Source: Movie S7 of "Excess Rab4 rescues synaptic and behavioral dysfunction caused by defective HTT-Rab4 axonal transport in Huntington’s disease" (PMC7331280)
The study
The authors film fluorescently tagged proteins moving inside axons of dissected third-instar Drosophila larvae, and ask which vesicle cargoes, motors and accessory proteins are linked to huntingtin (HTT), the protein mutated in Huntington's disease.

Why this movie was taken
It is one of a set of two-colour movies, each pairing HTT or Rab4 with another vesicle protein. This larva expresses human HTT with a non-pathogenic 15-glutamine tract tagged with mRFP (HTT15Q-mRFP, red) and the synaptic vesicle protein synaptotagmin tagged with GFP (Syt-GFP, green). Overlapping red and green signals appear yellow. Both channels were recorded simultaneously through a beam splitter on a widefield fluorescence microscope, in axons of the mid-region of the larva, and are merged in one narrow panel. According to the methods, movies have 150 frames at 500 ms exposure; this file has 149, with no clock. The length of the white scale bar is not stated for the movie, nor is which end faces the cell body. The yellow arrow is an added annotation.

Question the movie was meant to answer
How do HTT and synaptotagmin signals move along the axon, and do they travel together or separately?

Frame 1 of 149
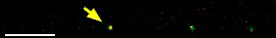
Motor neurons of the larva send long axons through the segmental nerves, and each axon supplies its distant terminals by moving vesicles along microtubules that are mostly oriented plus-end outward. From other work, kinesins carry vesicles toward the synapse and dynein brings them back; synaptotagmin travels with the kinesin-3 KIF1A (Unc-104 in flies), and kinesin-1 or dynein defects make it pile up in larval axons (PMC4134223). Synaptotagmin is a membrane-spanning calcium sensor, so Syt-GFP marks the vesicle itself. HTT has no membrane span; it associates with vesicles from the cytosol and binds dynein directly, and dynactin and kinesin light chain through HAP1 (PMC3610688). The experiment asks whether normal-length HTT15Q rides on synaptotagmin carriers, and only shared movement over time can test that well.

At this moment the axon holds three clear puncta strung nearly along one line, widely spaced, so cargo here is sparse and not jammed. The arrowed punctum contains both HTT and Syt. The other two show Syt with no clear HTT; the nearer one has a pale core, but its tint is neutral and not HTT-weighted. Synaptotagmin carriers therefore probably differ in how much tagged HTT they bear. A vesicle is smaller than the resolution limit, so overlap could also be two neighbouring carriers. One frame cannot show which puncta are moving, or in which direction.

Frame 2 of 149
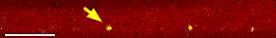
All three synaptotagmin carriers stay on the same line, close to where they were, so none makes a long run in this roughly half-second step. The arrowed punctum and its neighbour sit very slightly to the same side of their earlier positions, a shift too small to separate motor-driven movement from tissue drift or localisation error. Carriers that stay put for so short a time could be paused, tethered to the microtubule or moving slowly.

The HTT channel rises across the whole field, inside and outside the puncta, and every carrier looks brighter in synaptotagmin too. Real recruitment of HTT from the cytosol would brighten individual carriers in HTT alone and leave their surroundings dark, so this is a change in illumination or display scaling. It also makes any Syt punctum look doubly labelled, so the apparent HTT on the second and third carriers is not evidence of new binding. My earlier suggestion that carriers differ in HTT load is therefore insecure, since the first frame may have under-displayed HTT.

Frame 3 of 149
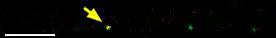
The arrowed carrier keeps both HTT and synaptotagmin, while its two neighbours on the same line again show almost only synaptotagmin. HTT signal falls across the whole field at once, so the carriers did not shed HTT; detachment would dim individual vesicles, and this reverses the display or illumination jump of the last frame. Compared within this one frame, the arrowed carrier does show more HTT than the others, as in frame 1, so my first suggestion of unequal HTT loads regains support. A small amount of HTT on the neighbours could still fall below the display threshold.

None of the three makes a clear run. The arrowed carrier sits slightly further in the direction of its earlier shift, while the other two sit slightly the opposite way. Uniform tissue drift would not do that, but steps this small could reflect changed channel weighting as easily as slow motor movement.

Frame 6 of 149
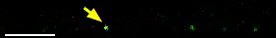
The arrowed carrier creeps along the axon with HTT and synaptotagmin still overlapping. It shifts away from its two neighbours over the first two steps, then barely moves in the last. Those neighbours edge the opposite way, continuing the divergence of frame 3. That persistence makes changed channel weighting a weaker explanation and argues against uniform tissue drift, although local deformation of the nerve could still contribute.

Each carrier covers less than about one punctum width in roughly 1.5 seconds, so none makes a sustained fast run. Opposite motion along one line would fit different active motors, kinesin on one side and dynein on the other, but the axon's orientation is unknown. Short engagements broken by pauses, or drag from tethers, could probably produce such creeping.

A fainter synaptotagmin punctum is now discernible between the two neighbours, perhaps a carrier with little Syt-GFP or one slightly out of focus. The neighbours remain mainly synaptotagmin, supporting unequal HTT loads.

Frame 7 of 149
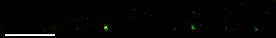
The doubly labelled carrier is now essentially paused, with HTT and synaptotagmin still overlapping at the same spot on the axon. The pause noted over the last step therefore continues, which would fit a vesicle whose motors are briefly disengaged, held in balance or tethered to the microtubule; the movie cannot yet tell these apart. The two mainly synaptotagmin neighbours edge slightly further away from it, in the same direction as before, but by only a fraction of a punctum width. Shared labelling of the stationary carrier supports HTT sitting on or very near a Syt vesicle, but does not yet show them travelling together.

The faint synaptotagmin punctum between the neighbours dims, and another weak one becomes visible on the near side of the closer neighbour. Both are near background, so they could be dim carriers drifting through focus or noise, and I would not count either as an arrival or departure.

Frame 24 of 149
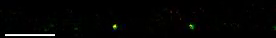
The doubly labelled carrier ends its pause and reverses. It stays put for about 2 seconds, then runs toward its neighbours, fastest at the start of the run, and covers most of its one and a half punctum widths within 2.5 seconds before creeping to another stop. HTT and synaptotagmin stay superimposed throughout, the first evidence here that they travel together, probably on one vesicle, although two tightly coupled carriers remain possible. Since its earlier creep was the other way, its kinesins and dynein probably alternate in control, or a tether first pulled it back. Which motor drives this run is unknown.

The mainly synaptotagmin neighbour only jitters in place, while the farthest carrier advances steadily in the same direction, covering about twice the distance and reaching the edge of view. The faint synaptotagmin punctum between them creeps the same way for a few seconds before it is lost. These different behaviours rule out uniform tissue drift, and the farthest carrier shows that synaptotagmin vesicles can move with little detectable HTT15Q. The middle carrier gains an off-centre pale patch only in the last frame; it is neutral, not HTT-weighted, so it is no sign of recruitment.

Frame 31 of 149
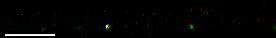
The doubly labelled carrier reverses again, now moving away from its neighbours and back along the stretch it just ran. It goes fastest in the first second, stalls for about 1.5 seconds, then creeps on, covering only one to two punctum widths overall. HTT and synaptotagmin move together through the turn. Two separate vesicles would have to reverse in step, so one shared vesicle becomes likelier. The middle carrier stays fixed, which excludes tissue drift. Opposing motors on this vesicle probably alternate, although elastic recoil from a tether could explain so short a return; whether HTT controls the switch cannot be judged here.

The middle carrier loses its patch of apparent HTT within one frame, so that was not recruitment. The farthest carrier, still at the edge of view, has stopped its steady advance or nearly so. Two faint synaptotagmin puncta beyond the doubly labelled carrier persist almost in place, probably dim or out-of-focus stationary vesicles.

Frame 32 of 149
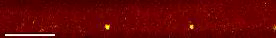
All three synaptotagmin carriers hold their positions over this roughly half-second step. The doubly labelled one has stopped creeping, with HTT and synaptotagmin still superimposed, so its short return run ends, at least momentarily, in another pause. Its motors may be disengaged or balanced, or a tether may hold it; one step cannot separate these. The farthest carrier remains at the edge of view, consistent with its advance having ended.

HTT signal jumps across the whole field at once, as in frame 2. Cytosolic HTT could not rise everywhere within half a second, so this is again illumination or display scaling. The middle and farthest carriers now stand out in the HTT channel too, even above the raised background, but their synaptotagmin jumps in the same frame, so this is not evidence that they recruited HTT. It also cannot exclude a little HTT on them below the usual display level. The two faint synaptotagmin puncta beyond the doubly labelled carrier can no longer be told from the speckle, so their loss does not mean those vesicles left.

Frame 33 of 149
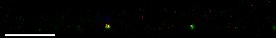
All three synaptotagmin carriers remain paused over this roughly half-second step. The doubly labelled one keeps HTT and synaptotagmin superimposed where its return run ended, so that stop now spans two consecutive steps. This is still too short to tell disengaged or balanced motors from a tether. The farthest carrier is still at the edge of view, with no resolvable advance.

HTT signal drops across the whole field, undoing the previous jump, so no vesicle shed HTT. With that background gone, the farthest carrier again shows synaptotagmin with little detectable HTT. The middle one is mainly synaptotagmin; its small pale core is neutral and shows no HTT excess. The doubly labelled carrier's clear HTT excess supports a real difference in HTT load. Both faint puncta beyond it are weakly visible again. The nearer is close to its old place, whereas the farther sits slightly more distant than before the jump, so that dim vesicle has probably begun to move away.

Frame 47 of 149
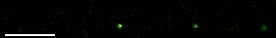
The doubly labelled carrier ends its pause and reverses for a third time, moving back toward its neighbours. It starts fastest, slows steadily and is almost stopped over the last two seconds, after about two punctum widths in roughly 7 seconds. HTT and synaptotagmin remain superimposed for most of this, strengthening the case for shared transport on one vesicle. A motor pulling against a growing load or an opposing motor team could give that slowing; relaxation of a tether could too.

The farthest carrier waits at the edge of view, then probably reverses, moving inward and opposite to its earlier advance, more quickly at the end. An incoming carrier replacing it there cannot be fully excluded. The middle carrier mostly jitters, with only a small late shift toward the farthest one. On the other side of the doubly labelled carrier, the farther dim synaptotagmin punctum, still until now, runs away by about three punctum widths in 2.5 seconds and then nearly stops. Synaptotagmin carriers therefore start, stop and switch direction independently, with or without much detectable HTT15Q.

HTT looks weaker relative to synaptotagmin on the doubly labelled carrier late on, but bleaching or display scaling could explain this without HTT detaching.

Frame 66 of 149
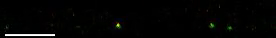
The two mainly synaptotagmin carriers now move toward each other, so opposite directions of transport run side by side in this nerve. The farthest carrier continues its inward run (toward the doubly labelled one) for about 4 seconds, pauses for about 3 seconds, then advances more slowly. The middle carrier creeps outward (toward the nearby edge of view), stalls over much the same time, then speeds up, and the gap shrinks to about three punctum widths. Kinesin probably drives one and dynein the other; they run on slightly offset lines, so they may use different microtubules or even neighbouring axons. The middle carrier was therefore paused or reversibly tethered before, not permanently anchored.

The doubly labelled carrier stays nearly paused, nudging forward and then slipping back by about half a punctum width. HTT and synaptotagmin remain superimposed, so its weaker HTT at frame 47 was not lasting detachment. The middle carrier's run proceeds with no consistent HTT15Q signal; recruited HTT is not a visible trigger. The dim punctum on the far side also reverses: it returns by about one punctum width, holds for about 2 seconds, then runs away again toward the edge.

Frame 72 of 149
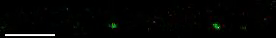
The two mainly synaptotagmin carriers meet and can no longer be resolved from each other. The middle one slows and nearly stops, while the farthest keeps closing in until they form one broad signal, which becomes more compact in the last frame. They are probably passing or pausing side by side on neighbouring tracks; overlap below the resolution limit is not evidence of fusion. The middle carrier's stall could reflect crowding, but it has paused alone before.

A dimmer synaptotagmin carrier enters from the same end as the farthest one and runs inward steadily, just under one punctum width per step. This is the fastest sustained movement so far, though the farthest carrier's earlier inward run was longer. It shows little detectable HTT15Q, and probably reflects one motor type acting without effective opposition.

The doubly labelled carrier stays paused for about 2 seconds, then accelerates away from the others, another reversal. HTT and synaptotagmin leave together, but its HTT drops sharply in the last frame. One weak frame cannot show detachment.

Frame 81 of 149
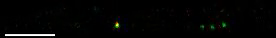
The crowded synaptotagmin signal resolves into three separate carriers, which supports passing over fusion. The dim newcomer runs into the cluster and merges within about 1.5 seconds. One punctum then separates on the outward side, on the slightly offset line, stalls and slips back a little. It is probably the middle carrier. The other two stay unresolved on the shared line for a few steps, until one pulls ahead inward by about two punctum widths. The dim carrier may have overtaken the farthest one, but identities were lost during overlap, and splitting of one carrier cannot be excluded. Meeting slowed some carriers without blocking traffic, and all three still show little detectable HTT15Q.

The doubly labelled carrier moves away for one more step, reverses again and creeps back for about 2 seconds before stopping. HTT is clear again within the first step and turns with synaptotagmin, so its drop at frame 72 was not lasting detachment. These repeated short reversals within a small stretch fit opposing motors or an elastic tether.

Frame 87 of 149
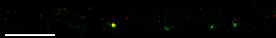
The three mainly synaptotagmin carriers now separate fully and behave in three different ways, so control lies with each vesicle rather than the whole axon. The leading one surges inward in the second step, then settles to just under one punctum width per step, heading toward the doubly labelled carrier. Its dimness and sustained fast run match the newcomer of frame 72, making it likelier that the dim carrier overtook the farthest one. The carrier behind it, probably the original farthest one, stays put for all 3 seconds, paused or tethered. The third, probably the middle carrier, resumes its outward run slowly and steadily, probably under the opposite motor. None shows convincing HTT15Q.

The doubly labelled carrier nudges toward the others, pauses, then reverses away with one quick step, covering less than one punctum width. HTT and synaptotagmin turn together; a one-frame dip in HTT recovers. Tagged HTT therefore travels with this vesicle, but in this movie the longest, fastest run belongs to a carrier with little detectable HTT15Q, although endogenous huntingtin would be invisible.

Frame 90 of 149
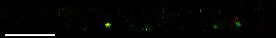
The doubly labelled carrier extends its latest reversal into a short run away from the others. It moves little in the first step, then takes two quicker steps, covering about one punctum width in 1.5 seconds. HTT and synaptotagmin stay superimposed, again fitting one shared vesicle.

The leading synaptotagmin carrier keeps running inward in the same direction, about one punctum width per step and somewhat more in the last. It gains on the doubly labelled carrier, so two vesicles differing in detectable HTT15Q share a direction but not a speed. Its signal becomes faint and spread, probably from motion during the exposure or loss of focus, so its final position is less certain.

The carrier that had been paused now creeps outward, reversing the inward run that brought it into the crowd, almost in step with the third one and keeping their spacing. A change of dominant motor could do this, but local nerve stretch is an alternative. A faint HTT patch beside the third carrier stays nearly in place as that carrier edges past, so it is not convincing cargo-bound HTT.

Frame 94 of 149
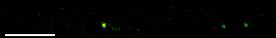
The dim synaptotagmin carrier sustains its fast run and nearly catches the doubly labelled vesicle. It covers about one punctum width in each of four steps, with no visible pause, and narrows the gap to roughly a third. Such even speed fits one motor type pulling with little opposition, still with little detectable HTT15Q. Its smooth progress also supports its uncertain position at frame 90. It runs on a slightly offset line, so it may use a neighbouring microtubule or axon and could pass without contact.

The doubly labelled carrier creeps the same way by about half a punctum width, with HTT and synaptotagmin still superimposed. HTT dips, then recovers, so nothing suggests detachment.

The two outward carriers no longer keep step: the inner one closes slightly on the other, then stops in the last step while the outer one speeds up. That weakens nerve stretch as an explanation for their movement and favours separately controlled motors. The HTT patch beside the outer carrier disappears as that carrier moves on, confirming it was not cargo.

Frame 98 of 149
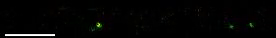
The dim synaptotagmin carrier overtakes the doubly labelled vesicle, so the slower cargo does not block the axon. It closes in over the first two steps while slowing to about half its earlier pace, overlaps its neighbour in the third, and emerges faintly ahead in the last, having regained at least its former speed. It stays on the slightly offset line, so it probably passes on another microtubule or in a neighbouring axon. The slowing could reflect brief crowding, but its faint, spread signal makes single steps imprecise.

The doubly labelled carrier is not swept along: it creeps the same way by just under one punctum width, mostly in the first second, before the other passes. HTT and synaptotagmin stay together on it, and the passing carrier leaves with no detectable HTT15Q, so the encounter gives no sign of HTT transfer.

The two outward carriers both advance by about one punctum width. The inner one resumes immediately, so its stop at frame 94 was brief, and it gains on the outer one in the last step, again suggesting independent motors.

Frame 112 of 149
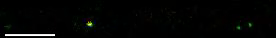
The doubly labelled carrier creeps on with HTT and synaptotagmin superimposed, now without reversing. It barely moves for several seconds, drifts slowly, then covers about a punctum width in the last second. By then the dim carrier is far ahead, so direct dragging cannot explain this spurt; motors briefly escaping opposition or a tether would fit. HTT dips midway and returns, again giving no sign of lasting detachment.

The dim synaptotagmin carrier runs on to the edge of view at roughly one punctum width per frame on average. It almost vanishes once but reappears along the expected path, so the slowing at frame 98 was brief at most. This persistence supports one dominant motor type, still with little detectable HTT15Q.

The outer of the two outward carriers pauses. The inner keeps advancing for about 3.5 seconds, halving the gap, then stalls and slips back slightly at the end. Crowding could contribute, but the two remain resolved, and both have stalled elsewhere alone.

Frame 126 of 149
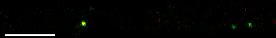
The doubly labelled carrier moves on away from the others in two bursts separated by a pause. It covers nearly a punctum width in the first second, holds or slips back slightly for about 3.5 seconds, then speeds up again toward the end. HTT dips twice and recovers, staying on the synaptotagmin punctum through both bursts. Motors that repeatedly win and lose against opposition or a tether would probably give this stop-and-go motion.

The inner of the two mainly synaptotagmin carriers reverses: within about 1.5 seconds it drops inward by over a punctum width, then creeps partway back and stalls. Its slip at frame 112 was probably the start of this. The outer one jitters, shifting inward much less, so nerve movement could explain only part of the reversal. A switch of motors or recoil from a tether fits better.

The dim carrier leaves view within the first second at its usual pace. Weak HTT-only patches flicker between the carriers, too faint and brief to count as separate HTT cargo.

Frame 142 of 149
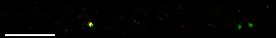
The doubly labelled carrier reverses once more and runs back toward its neighbours. It first holds for about 1.5 seconds, slips away from them by nearly one punctum width and holds again. It then turns and covers about one and a half punctum widths in the last 2.5 seconds. HTT is weak on it at times, including early in the run, but recovers and is clear at the new position. The neighbours stay mainly synaptotagmin in that last frame, so this is not field-wide scaling, and HTT most likely travelled with the vesicle.

The inner of the two other carriers pauses for about 2.5 seconds, moves inward by just over one punctum width, then reverses and speeds back toward the outer one. The outer carrier stays fixed, which excludes whole-nerve drift. Although both reversals come close together in the same direction, the two carriers' earlier moves differ in timing and size, so separately controlled opposing motors, or tethers, remain likelier than a shared pull on the axon.

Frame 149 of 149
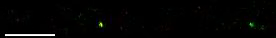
The inner synaptotagmin carrier continues its outward run and probably passes the outer one. It speeds up, merges with the outer carrier for about a second, then a faint signal emerges beyond it on the same slightly offset line and slows in the last step. The outer carrier stays fixed throughout. Passing on another microtubule or in a neighbouring axon fits best, although identities blur during overlap and the emerging signal is weak. Neither carrier shows convincing HTT15Q.

The doubly labelled carrier keeps running toward them, creeping for about 2 seconds, then going about twice as fast before easing off, for almost two punctum widths in all. HTT flickers but is clear at the end, so it travelled with the vesicle.

Over the whole movie, HTT15Q and synaptotagmin share one carrier through many reversals, while other synaptotagmin carriers move both ways with HTT signal that averages to nothing. HTT therefore joins only some synaptotagmin carriers detectably here; whether it controls their motors cannot be judged from so few vesicles.

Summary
Larval axons supply their distant synapses by moving vesicles along microtubules; other work assigns outward runs to kinesins and return runs to dynein. Here synaptotagmin marked several sparse carriers over about 74 seconds (0.5 s per frame), but only one also carried clear HTT15Q. That carrier crept, paused and reversed repeatedly: toward its neighbours by 11.5 s, away by 15 s and back by 23 s. After short reversals around 35–41 s it drifted away, stop-and-go, until about 65 s, then ran back from 68 s. It explored about seven punctum widths but ended only about one and a half from its start. Of the two mainly synaptotagmin neighbours, the farther reached the edge by about 10 s and probably returned from 22 s. The two approached each other by 32.5 s, met by 35.5 s and separated by 40 s. The farther one then reversed, followed the other back, reversed again more than once and probably passed it at the end. A dimmer synaptotagmin carrier entered at 33 s, ran almost steadily, overtook the doubly labelled one at about 48 s and left at about 56 s. A still fainter one beyond the doubly labelled carrier stayed put, then ran away, returned and left between 15 and 36 s. Opposing motors or elastic tethers probably produced the reversals. Axon orientation is unknown, so no run can be assigned to a motor.

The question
The movie answers partly. HTT15Q and synaptotagmin travel together on one carrier: they stay superimposed through its runs and reversals (frames 7–47, 66–98, 126–149). HTT dips lasted a few frames at most, and its HTT was as bright at the end as at the start, so detachment was not shown. Simultaneous recording makes shared turns good evidence for one vesicle, but the file's colours share fine detail, so offsets smaller than a punctum cannot be tested, and two tightly coupled carriers remain possible. Synaptotagmin also travels in both directions without detectable HTT15Q (frames 47–72), and on the fastest carrier (frames 67–114). HTT signal on these carriers averages to nothing outside two brief display jumps, although trace HTT could be missed. No convincing HTT-only carrier moved. The two proteins are therefore together on some carriers and apart on others. One doubly labelled vesicle cannot give proportions, direction bias or HTT's causal role, and endogenous huntingtin is invisible. In other work, larvae lacking fly huntingtin move Syt-GFP vesicles more slowly (PMC3610688), and phosphorylated HTT recruits KIF1A to synaptic vesicle precursors in mouse neurons (PMC10365837).

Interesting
The HTT-bearing carrier shuttled and drifted slowly, whereas a dim synaptotagmin carrier crossed the whole view in about 23 s without clear reversal, at about twice the other's fastest pace. HTT load might favour balanced opposing motors, or the carriers might differ in size or tethering; other carriers without detectable HTT15Q also reversed, so HTT15Q is not needed for reversal here. Confidence is high in the contrast, low in the cause. Track many carriers with known axon orientation, then repeat after huntingtin loss or with reduced kinesin or dynein.

Carriers met and passed without lasting blockage, on slightly offset lines (frames 66–81, 94–98, and probably 142–149). They may use separate microtubules or neighbouring axons. Confidence is moderate, since identities blur during overlap. Label single axons and microtubules, and image at super-resolution.

Carriers often slowed before stopping and made short return movements (frames 24–47, 112–126). This could reflect motor tug-of-war or elastic tethers. In purified systems, vesicles bearing dynein and kinesin-3 pause in a tug-of-war and then reverse without regulators, while their runs are not slowed (PMC10662051). Confidence is moderate in the motion, low in the mechanism. Faster imaging could separate the decaying recoil of a tether from motor-driven returns, and acute motor inhibition should abolish only the latter.

